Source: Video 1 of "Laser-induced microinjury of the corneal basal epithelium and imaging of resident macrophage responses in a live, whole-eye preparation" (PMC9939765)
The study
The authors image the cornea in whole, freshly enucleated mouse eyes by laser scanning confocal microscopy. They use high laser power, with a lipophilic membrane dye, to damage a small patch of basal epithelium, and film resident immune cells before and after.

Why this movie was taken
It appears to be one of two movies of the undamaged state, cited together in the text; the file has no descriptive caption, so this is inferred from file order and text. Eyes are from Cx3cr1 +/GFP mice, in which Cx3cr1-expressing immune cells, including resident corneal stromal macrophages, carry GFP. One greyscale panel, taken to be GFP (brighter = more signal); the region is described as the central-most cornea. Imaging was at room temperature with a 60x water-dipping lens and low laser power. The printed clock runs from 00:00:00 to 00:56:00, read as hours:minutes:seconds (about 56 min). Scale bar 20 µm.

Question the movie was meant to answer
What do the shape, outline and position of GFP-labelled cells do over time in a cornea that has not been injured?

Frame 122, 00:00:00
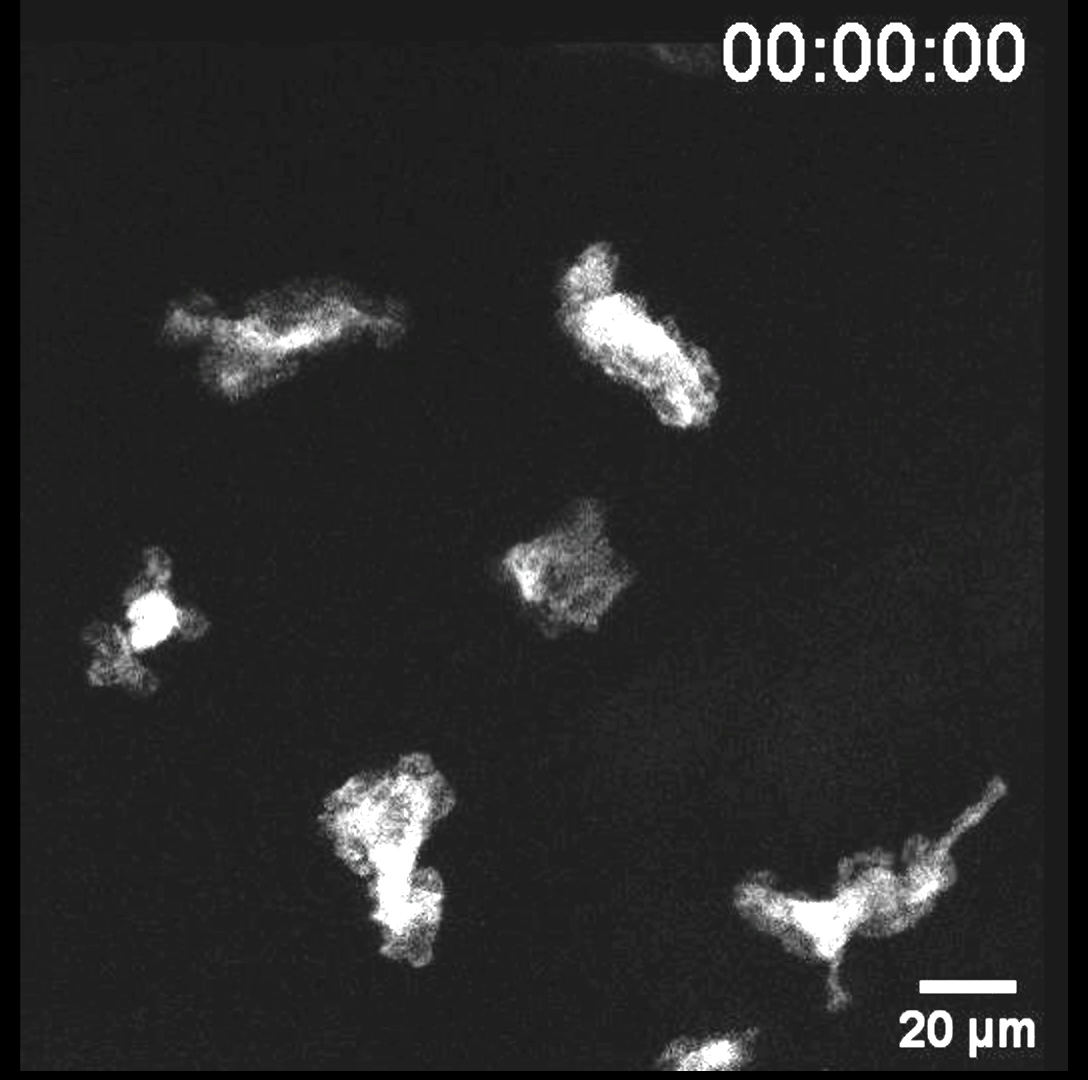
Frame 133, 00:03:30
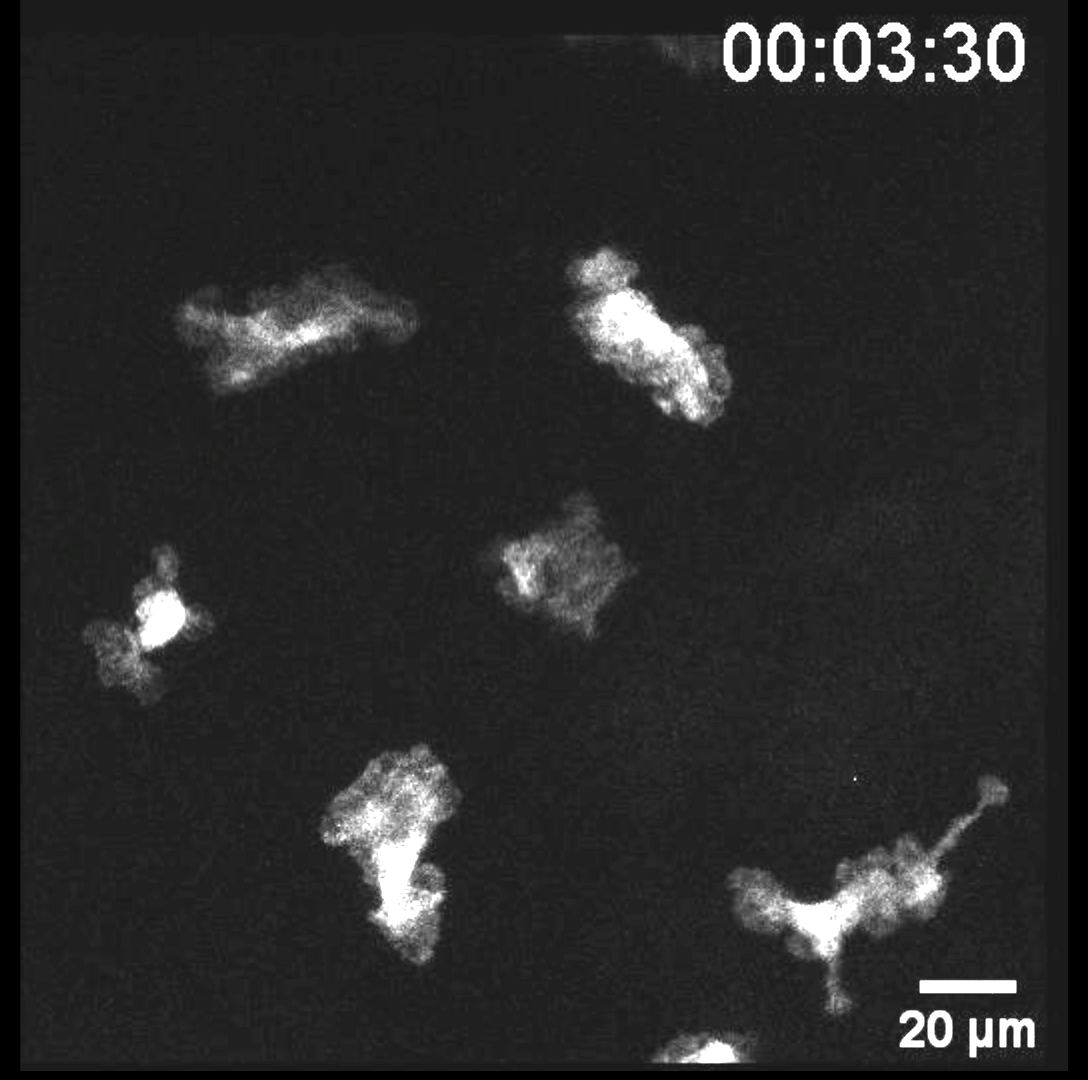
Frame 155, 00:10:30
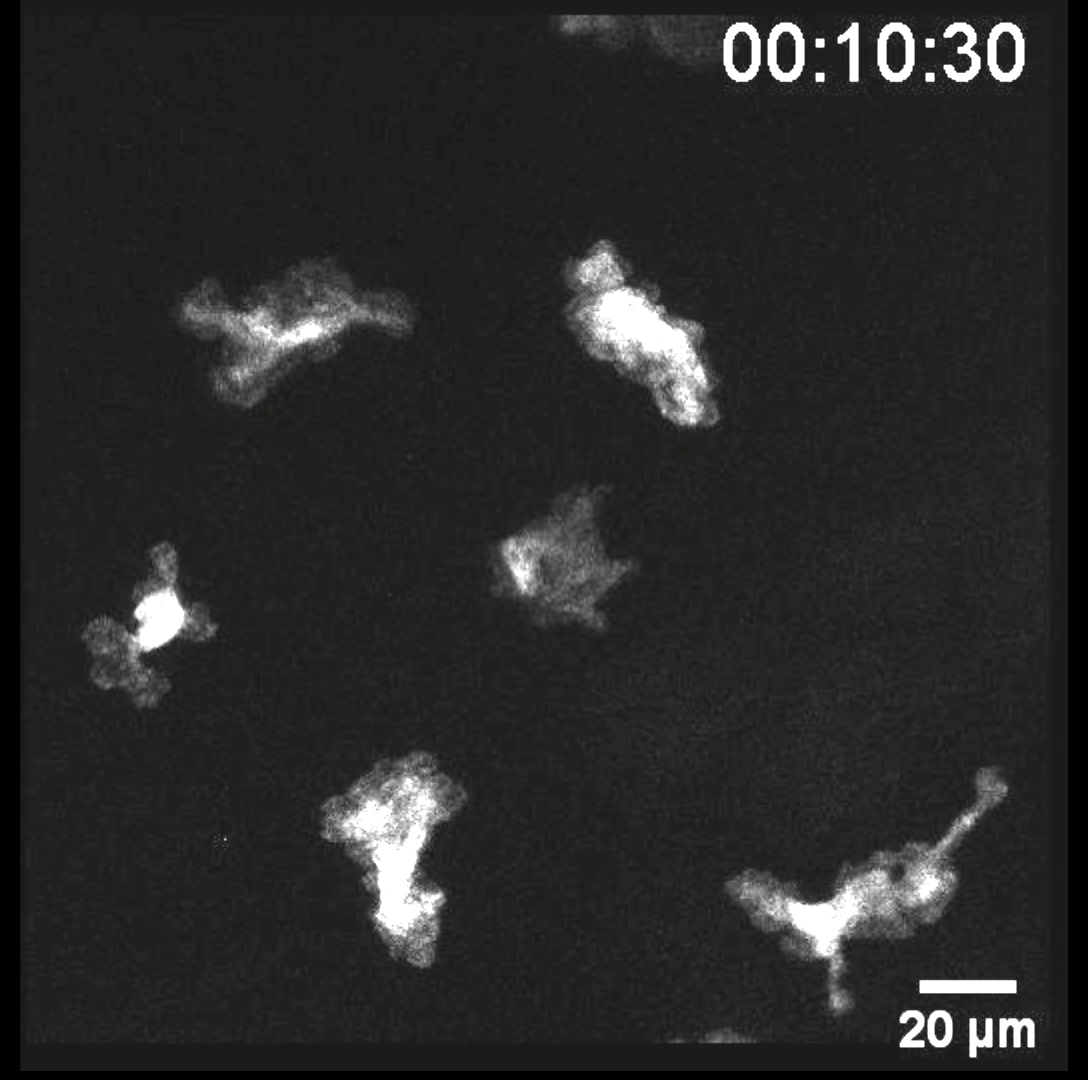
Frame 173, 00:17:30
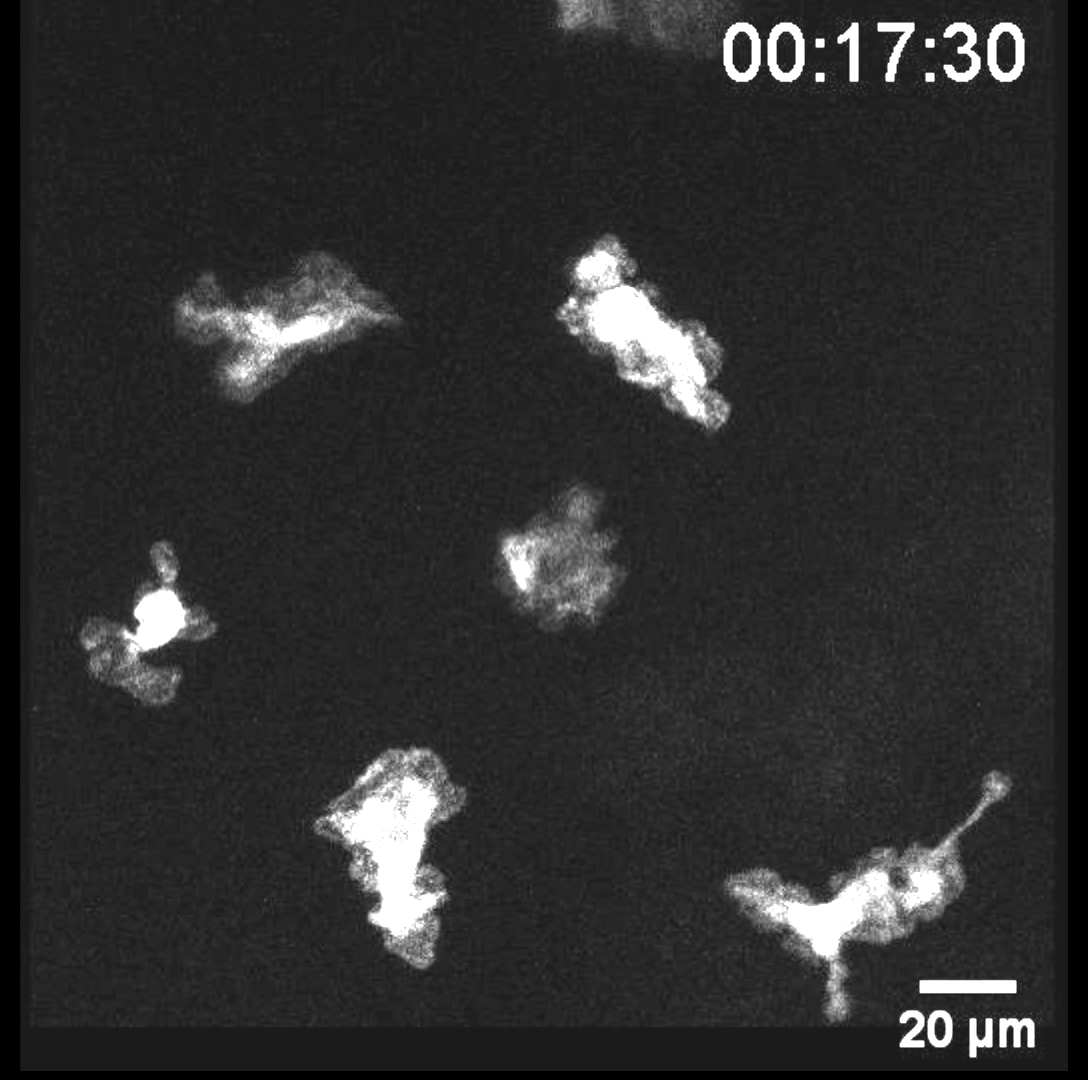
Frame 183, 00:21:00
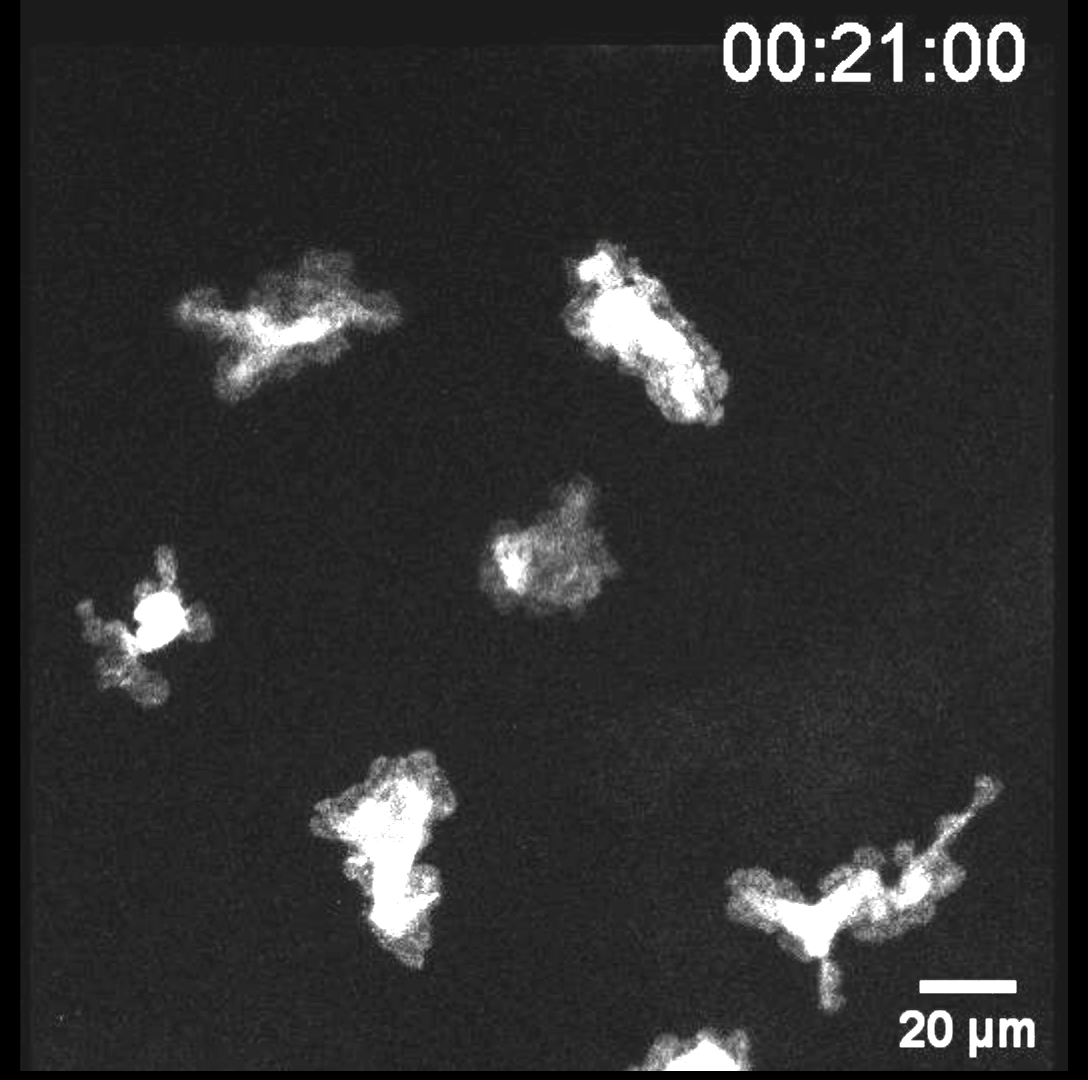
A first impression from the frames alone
Thin processes keep their reach for about 45 minutes while the broad lobes around them turn over. Seen: both thin processes are present at every genuine time point. Knobs, shaft widths and basal lobes change between images, yet the long tip ends within about 3 µm of its starting reach. Established: macrophage protrusions can be held by adhesion to matrix or stiffened by cytoskeleton. Inference: the cell has two membrane compartments, short-lived probing lobes and long-lived tethers that may hold it in its territory. Keeping reach while the shaft drains to a thread argues against simple inflation by cytoplasm. GFP cannot separate adhesion from a stiff core.

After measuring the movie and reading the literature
Two thin macrophage arms outlast some neighbouring lobes
In an uninjured mouse cornea kept outside the body, one immune cell kept its two slender arms for about 45 minutes while three of six other large protrusions in view shrank by more than half, but the long arm slowly thinned and pulled back and three wider or stubby protrusions lasted as well.

What cannot be tested comes first. Nothing in these movies labels adhesion, matrix, nerves beside these arms, or cytoskeleton, so the idea of a tether is untested. The authors give lobes a 2-3 minute cycle, shorter than the 3.5 minute interval, so lobe lifetimes cannot be measured properly either.

Resident macrophages of the mouse cornea sit still while pushing out and withdrawing small lobes. The first reader noticed one cell with two slender arms. The movie holds 14 distinct images; the last three repeat those of 38.5 to 45.5 minutes with a two-pixel shift. The reader stopped at the right place.

Both arms, 2 of 2 on one cell, are present in 14 of 14 images. The long tip stays within about 2 µm of its start until 38.5 minutes at the lower thresholds, 2.7 µm at the highest, then falls back by 2 to 5 µm. The side arm varies from -1.7 to +3.5 µm. Fluorescence in the outer long arm ends at about a third of its peak while background rises. I read this as slow thinning with late retraction, though a focus change at the tip could contribute.

Are the arms different from lobes? Some measurements say yes. Neither arm lost half its reach, whereas 11 to 23% of lobe detections did, depending on lag, and 23% of protrusions 7-12 µm long did at 28 minutes. Others say no. In micrometres the tips moved as much as lobe edges or more, and at 28 minutes the arms kept a median 0.85 of their reach against 0.96 for lobes. Counting separate large protrusions present at the start, 3 of 6 lost over half by the end and 3 of 6 did not. Two arms against six protrusions cannot establish two classes.

The other undamaged movie, one cell for nine minutes, shows 2 of 2 bulb-ended arms fixed to the body within 0.3 µm, but a lobe patch held its place too. Damage movies are mixed by eye: some thin ends last over 100 minutes, small stalked bulbs on another cell do not, and Figure 6C shows one bulb-ended arm not visible after damage.

Figures 6 and 7 and the full text describe cycling lobes and stationary cells, and say that slender dendritic cells keep their shape; persistent arms on undamaged macrophages are not reported. The nearest outside paper I opened, PMC7227427, describes long, relatively static processes on corneal dendritic cells.

What remains is small: on one cell, two slender arms lasted the film while some lobes did not, and the longer arm drained before it receded. Faster volumetric imaging of many cells, with collagen and nerves visible, is the useful next step.

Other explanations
1. Tether held by adhesion or a stiff core (about 12%). For: tip stays near its place to 38.5 min while the shaft thins. Against: recession afterwards; nothing tests anchoring.
2. Confinement to a collagen or nerve track (about 10%). For: straight arm, axis barely changes by eye. Against: neither is labelled in this movie.
3. No real difference between arms and lobes beyond length and chance (about 10%). For: only two arms on one cell; 3 of 6 other protrusions last; absolute movement is no smaller. Against: arms never lost half their reach and comparable protrusions often did.
4. Projection, focus or display scaling makes a changing process look fixed or thinning (about 6%). For: maximum projections with 3D drift correction are described; cell bodies saturate. Against: same place in 14 images; other cells do not dim by eye.
5. The cell is a dendritic cell (about 2% alone; compatible with the best explanation). For: slender processes define that type in the paper. Against: lobed like its neighbours; title card says macrophages.

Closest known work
PMC9939765 (source, opened): same cells; reports short cycling lobes and, separately, slender dendritic cells that keep their shape; no comparison of lifetimes on one cell.
PMC7227427 (opened, selected passages): nearest outside paper. Intravital imaging of mouse corneal conventional dendritic cells, which at steady state are elongated with long dendrites and relatively static. Same tissue and shape; different cell type, and no per-process lifetimes in the passages read. What is left as new: two slender arms and many changing lobes seen together on one Cx3cr1-GFP stromal cell, with the long arm thinning before it recedes.
PMC4961461 (not opened; abstract only): dermal macrophages extending protrusions into vessels at steady state; not lifetimes.
PMC4559444 (not opened; abstract only): transient neuronal filopodia maturing into stable branches; analogy only.
The dSEARCH reports were known here only through the source's text.

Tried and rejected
Late persistence as a product of repeated images: true for 49-56 min, false for 0-45.5 min. Stage drift: shifts up to about 6 px corrected; a second registration on cell cores agreed within about 2 px, or 0.4 µm. Bleaching as cause of thinning: unlikely, since background rises and cell bodies look no dimmer, but bodies are saturated so this is not a full test. Absolute tip movement as evidence for steadier arms: came out against. Median fraction kept at 28 min: came out against (0.85 arms, 0.96 lobes). Length-matched comparison: modest difference in favour, non-independent detections. My earlier wording that broad lobes lasted just as long was too wide: the lasting ones are a tapering end, a stub and part of the target cell's body. Blob tracking in Movie 2 was ambiguous and replaced by template matching. Not run: focus test from depth data (none available), arm lifetimes in Movies 4 and 5 by measurement (judged by eye only).

